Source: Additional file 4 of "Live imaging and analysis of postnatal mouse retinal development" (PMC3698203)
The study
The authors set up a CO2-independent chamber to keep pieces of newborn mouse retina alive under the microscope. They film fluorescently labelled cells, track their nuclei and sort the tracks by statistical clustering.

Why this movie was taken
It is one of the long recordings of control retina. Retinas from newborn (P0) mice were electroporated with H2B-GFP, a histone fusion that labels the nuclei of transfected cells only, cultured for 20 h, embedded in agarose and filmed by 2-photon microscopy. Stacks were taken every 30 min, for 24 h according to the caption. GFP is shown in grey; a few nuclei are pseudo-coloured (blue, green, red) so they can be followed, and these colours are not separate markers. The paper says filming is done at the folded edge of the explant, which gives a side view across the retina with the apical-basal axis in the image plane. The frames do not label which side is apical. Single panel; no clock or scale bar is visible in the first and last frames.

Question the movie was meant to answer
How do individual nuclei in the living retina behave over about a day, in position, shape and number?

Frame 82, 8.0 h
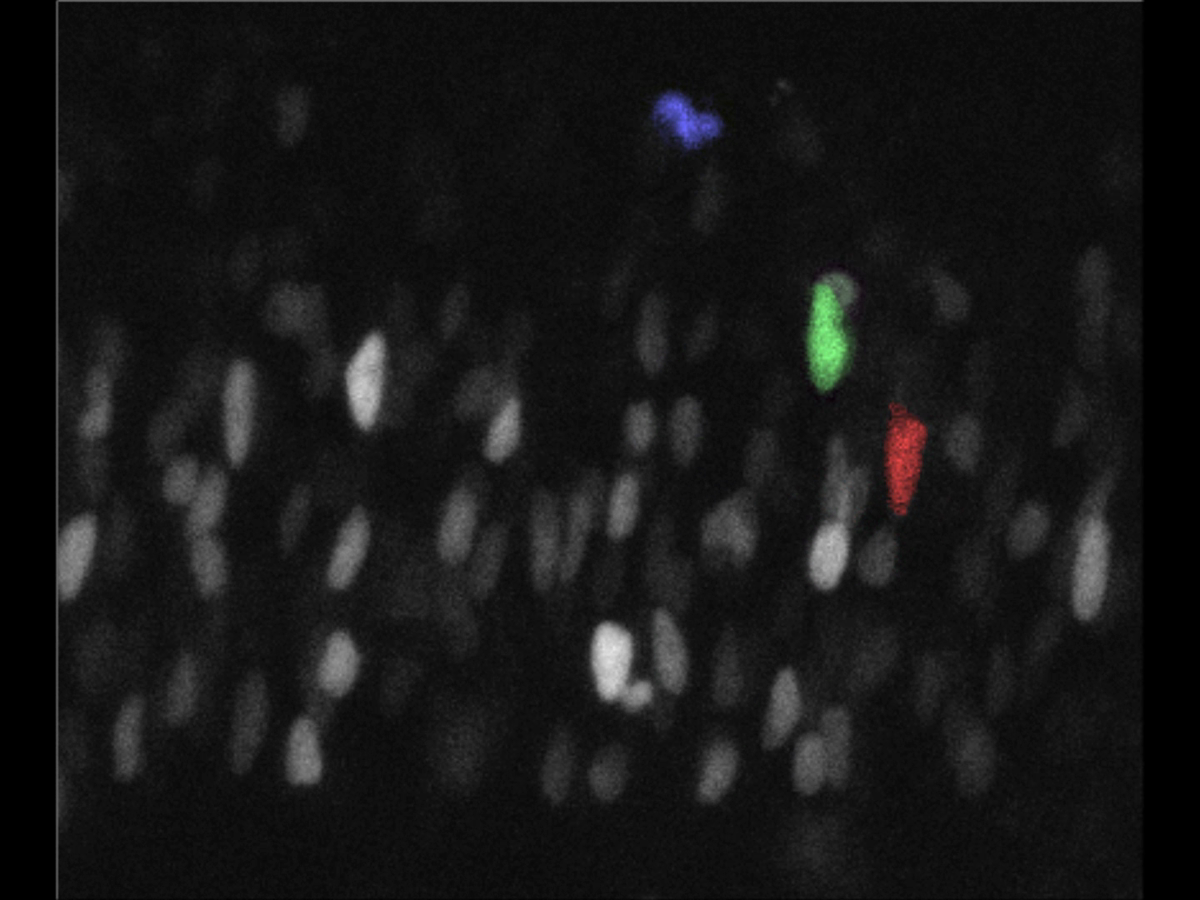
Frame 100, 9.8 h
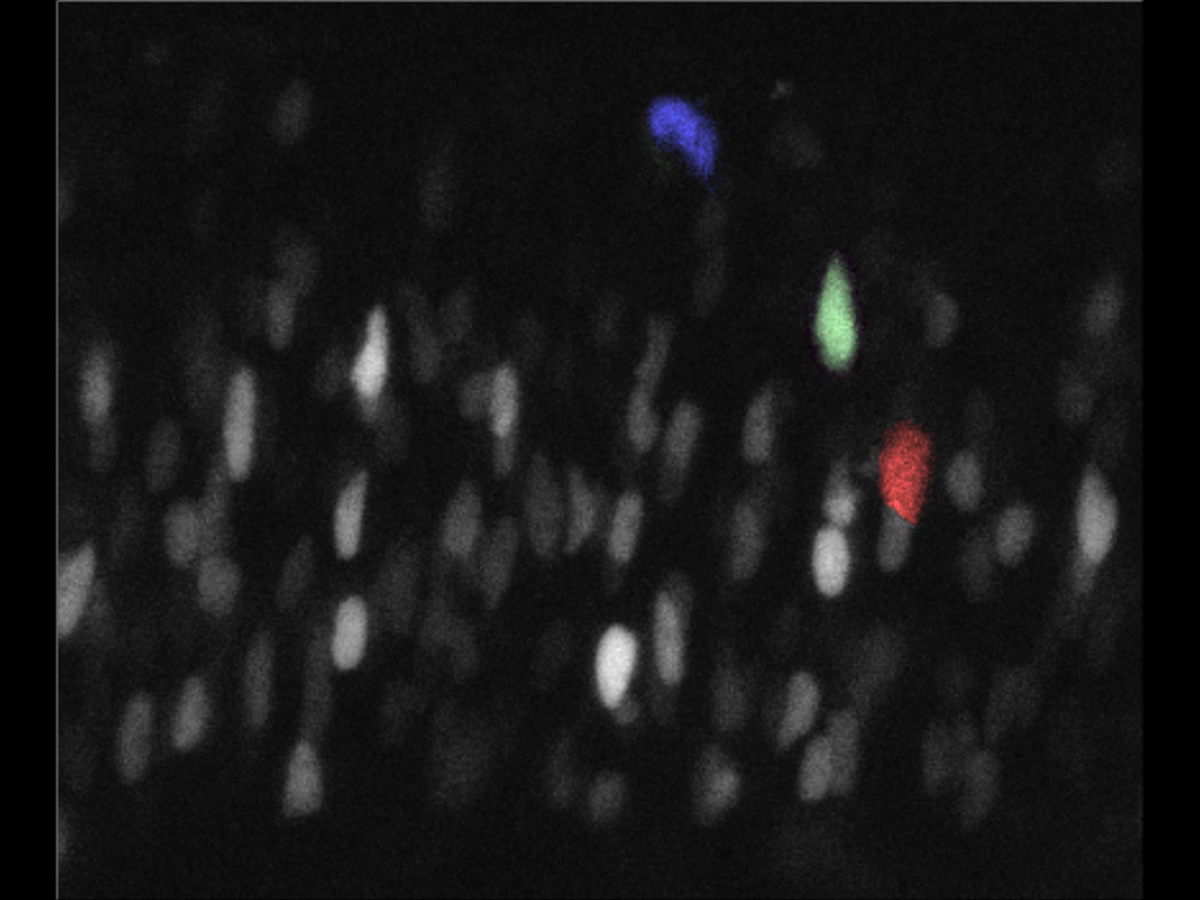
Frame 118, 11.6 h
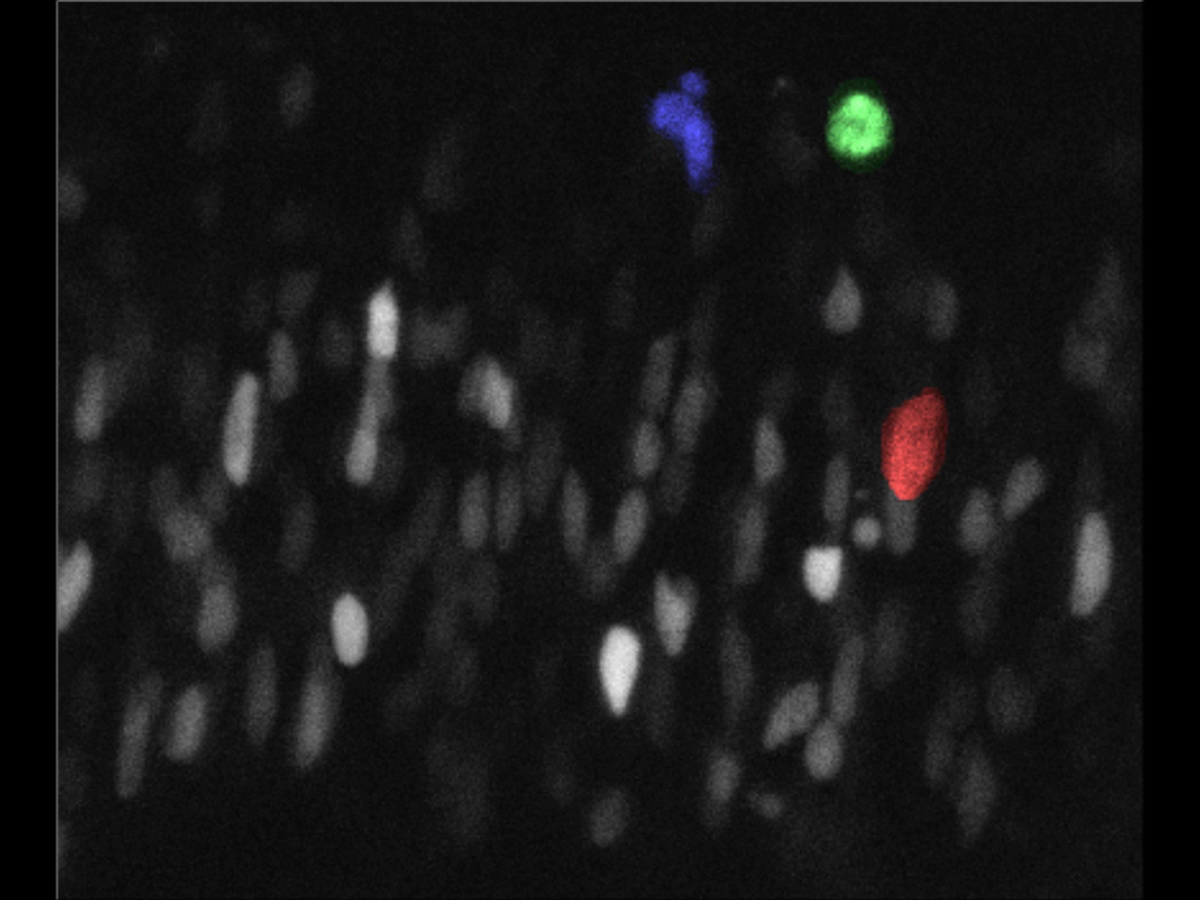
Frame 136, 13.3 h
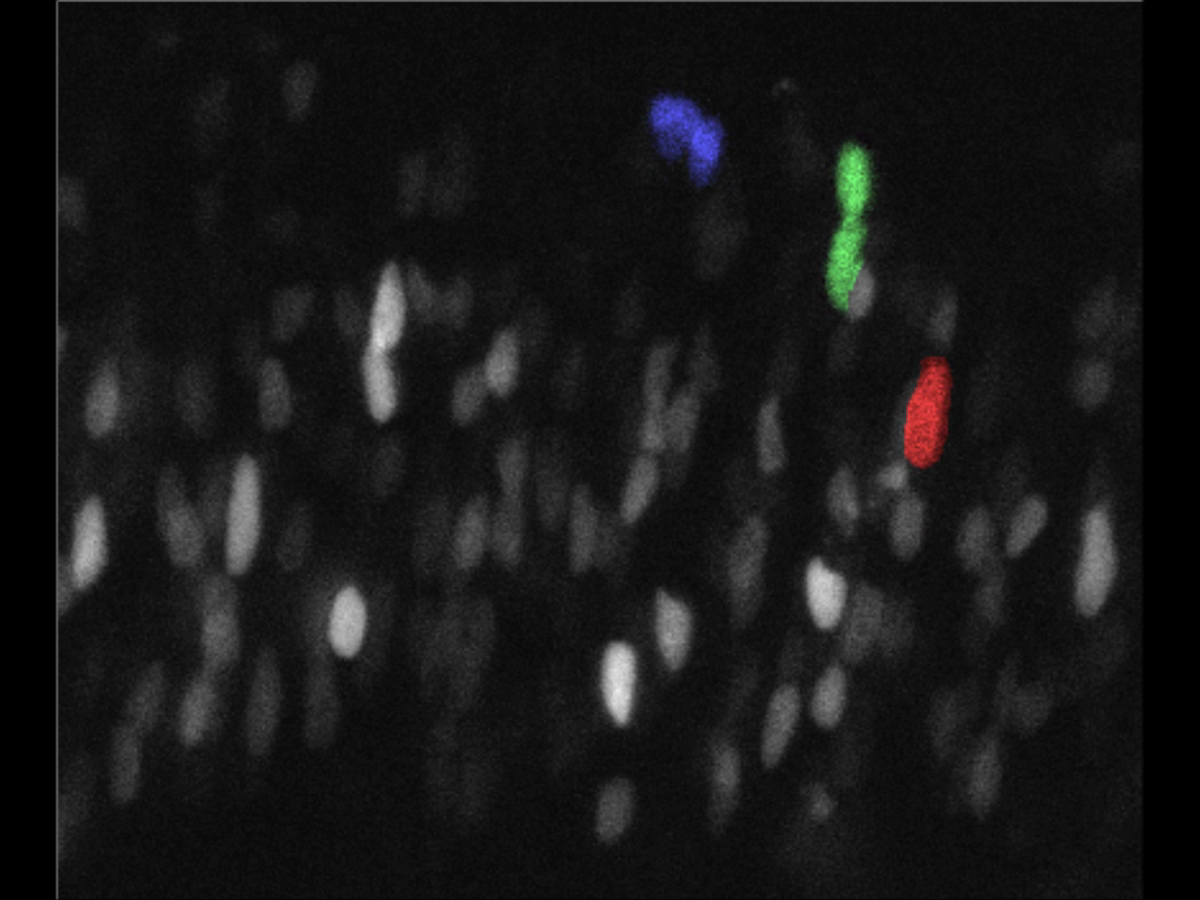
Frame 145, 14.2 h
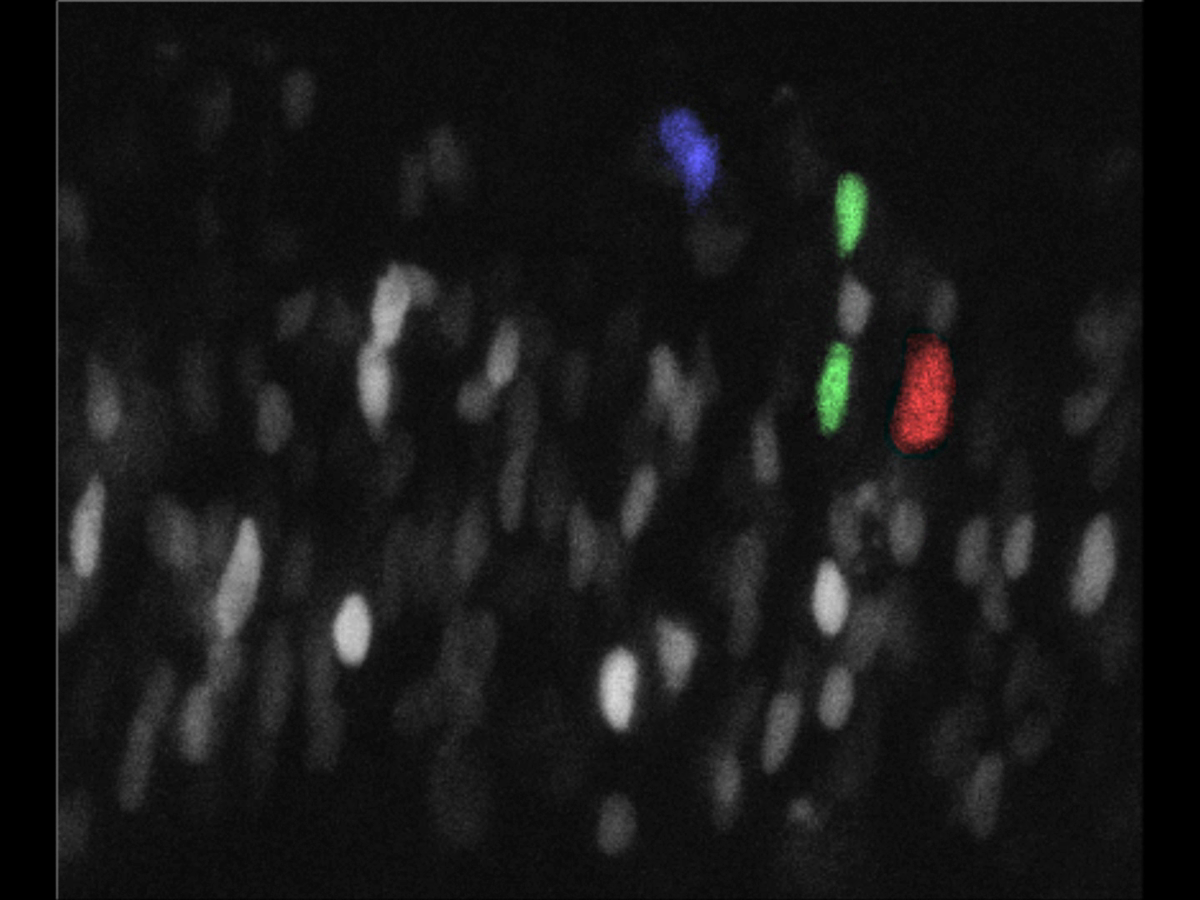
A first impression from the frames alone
Irregular, long-lasting mitotic chromatin that sheds a small piece at two times and still resolves into two nuclei. Frames: the nucleus rounds by about 7.5 h and becomes a lobed clump at 8.0 h. A small separate piece lies beside it at 8.9 h and is gone at 9.8 h. Another small piece lies on its apical side at 11.6 h and is gone by 13.3 h. The chromatin stays hooked or bilobed until two separate nuclei appear at 16.0 h, and both later move basally. Established knowledge: normal mitosis is far shorter, and lagging chromatin can form micronuclei. Inference: a faulty or light-stressed mitosis whose daughters still resume migration, or normal daughters that linger apically beside an unrelated fragment. Survival and basal return after apparent mis-segregation would be worth knowing in a developing retina.

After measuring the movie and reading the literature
Slow-parting sister nuclei, probably not prolonged division
In one retinal cell out of three followed, a nucleus that looked stuck in an hours-long broken division more likely divided within about an hour, with its two daughters overlapping near the tissue surface for about four hours beside small labelled bodies of unknown origin.

Retinal progenitor nuclei climb to the apical surface, divide, and their daughters move back basally. The first reader saw one nucleus (blue) apparently spend over eight hours as irregular mitotic chromatin while shedding pieces. Everything below concerns that one cell, with two other painted cells for comparison.

The tests that would settle it cannot be run: there is no z-stack, no membrane or spindle marker, and 30-min sampling missed anaphase.

The duration is wrong. The file holds 27 distinct pictures, and Additional file 3: Fig. S2 prints the same sequence at 30-min steps. The episode runs from 4.0 to 9.0 h, five hours.

A long mitosis is not needed to explain it. The nucleus is round at 4.0 h and a compact lobed clump of 2315 px at 4.5 h; by 5.0 h it covers 4439 px, and at 6.5-7.5 h it covers 4295-4546 px, like the two separated daughters at 9.0 h, 4575 px. Two or more bodies are resolved by shape in 5 of 8 pictures from 5.0 to 8.5 h. The daughters share the signal 47:53. I infer that division ended by about 5.0 h and that the daughters then overlapped in projection.

Several measurements resist this. Mean density at 5.5, 6.0 and 8.0 h is no lower than in the round nucleus; texture does not discriminate; summed GFP is not conserved. Intensity valleys are shallow until 8.5 h, three pictures show one shape peak, and the splitter mis-splits one green nucleus and misses the red notch. The authors also mark blue as mitotic at +7 h in Fig. 2B. I therefore hold this reading at about 65%, and a truly prolonged mitosis at about 13%.

The other painted cells differ: green separates within 1.5 h, while red stays one bilobed mass for at least two hours and never visibly separates. Staggered departure of sisters is known from embryonic mouse cortex.

The small bodies are real GFP signal, in 3 of 11 pictures, the first holding 5.5% of the blue signal. Similar sizes would suit a micronucleus. Changing position, absence in between, compact bodies elsewhere and 0 of 2 other painted cells with pieces count against it. Their owner is unknown.

The paper shows the sequence in Fig. S2 and Fig. 2B, and comments on no pieces or delay in the passages read. S5 gave no clear second case at coarser resolution; the other movies were hardly sampled.

A faulty, hours-long mitosis is thus not supported, though not excluded; the first reader's alternative, lingering daughters beside a fragment, fits better. Cause and any light damage are untested.

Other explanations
(1) Near-normal mitosis plus a micronucleus often hidden in projection, about 20%. For: bodies of similar size (413-449 px) in 3 of 11 pictures, the first just after the clump stage. Against: different side each time, absent in 8 of 11, compact bodies elsewhere, 0 of 2 other painted cells have one, no z-stack.
(2) Truly prolonged or faulty mitosis of 4-5 h, about 13% (raised). For: irregular outline, three peaks at 7.0 h, density at 5.5, 6.0 and 8.0 h not below the round stage, arrowhead at +7 h in Fig. 2B. Against: area matches two separated nuclei at 6.5-7.5 h, and the ends are near-equal nuclei.
(3) Painting or tracking error for the main body, about 2%. Against: shapes are in the unpainted signal. The paint did choose which small bodies to colour: 2 of 3.
Light stress could add to any of these and was not testable.

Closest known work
Nearest, opened in passages: PMC5931692, embryonic mouse cortex: sister nuclei leave the apical zone sequentially, the process-inheriting one first; their model uses a 0-3 h lag. Same: staggered basal departure. Differs: cortex, no fragments in the passages read. Left as new: only one postnatal retinal cell with about 4 h of joint apical residence and unexplained small bodies. Also opened in passages: PMC2727499, zebrafish: wild-type prometaphase to anaphase 7-12 min, condensin mutants delayed, with chromatid bridges; mutant, another species. PMC6139133, mouse retinal slices: stochastic G1 migration, no sister-separation time in the passages read. PMC8356022, mouse rod nuclei move repeatedly after mitosis. Abstracts only: PMC6565622, damaged brain progenitors are eliminated; PMC2851613, HeLa micronuclei are stable up to one cell cycle.

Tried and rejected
8.5 h duration: rejected. Pieces as pure paint: rejected, GFP lies beneath. One proven persistent piece: not established; fit failed at 6.5 h. Mean density and texture as a clean mitotic marker: failed at 5.5, 6.0 and 8.0 h. Shape-peak splitting as proof of two nuclei: not clean, it splits a single green nucleus and misses the red notch. GFP sum as a check of chromatin content: not conserved. 3-min movie covering the event: no, it registers to the end. Second case in S5: none clear; the bright pair near x=570 cannot be proved sisters.

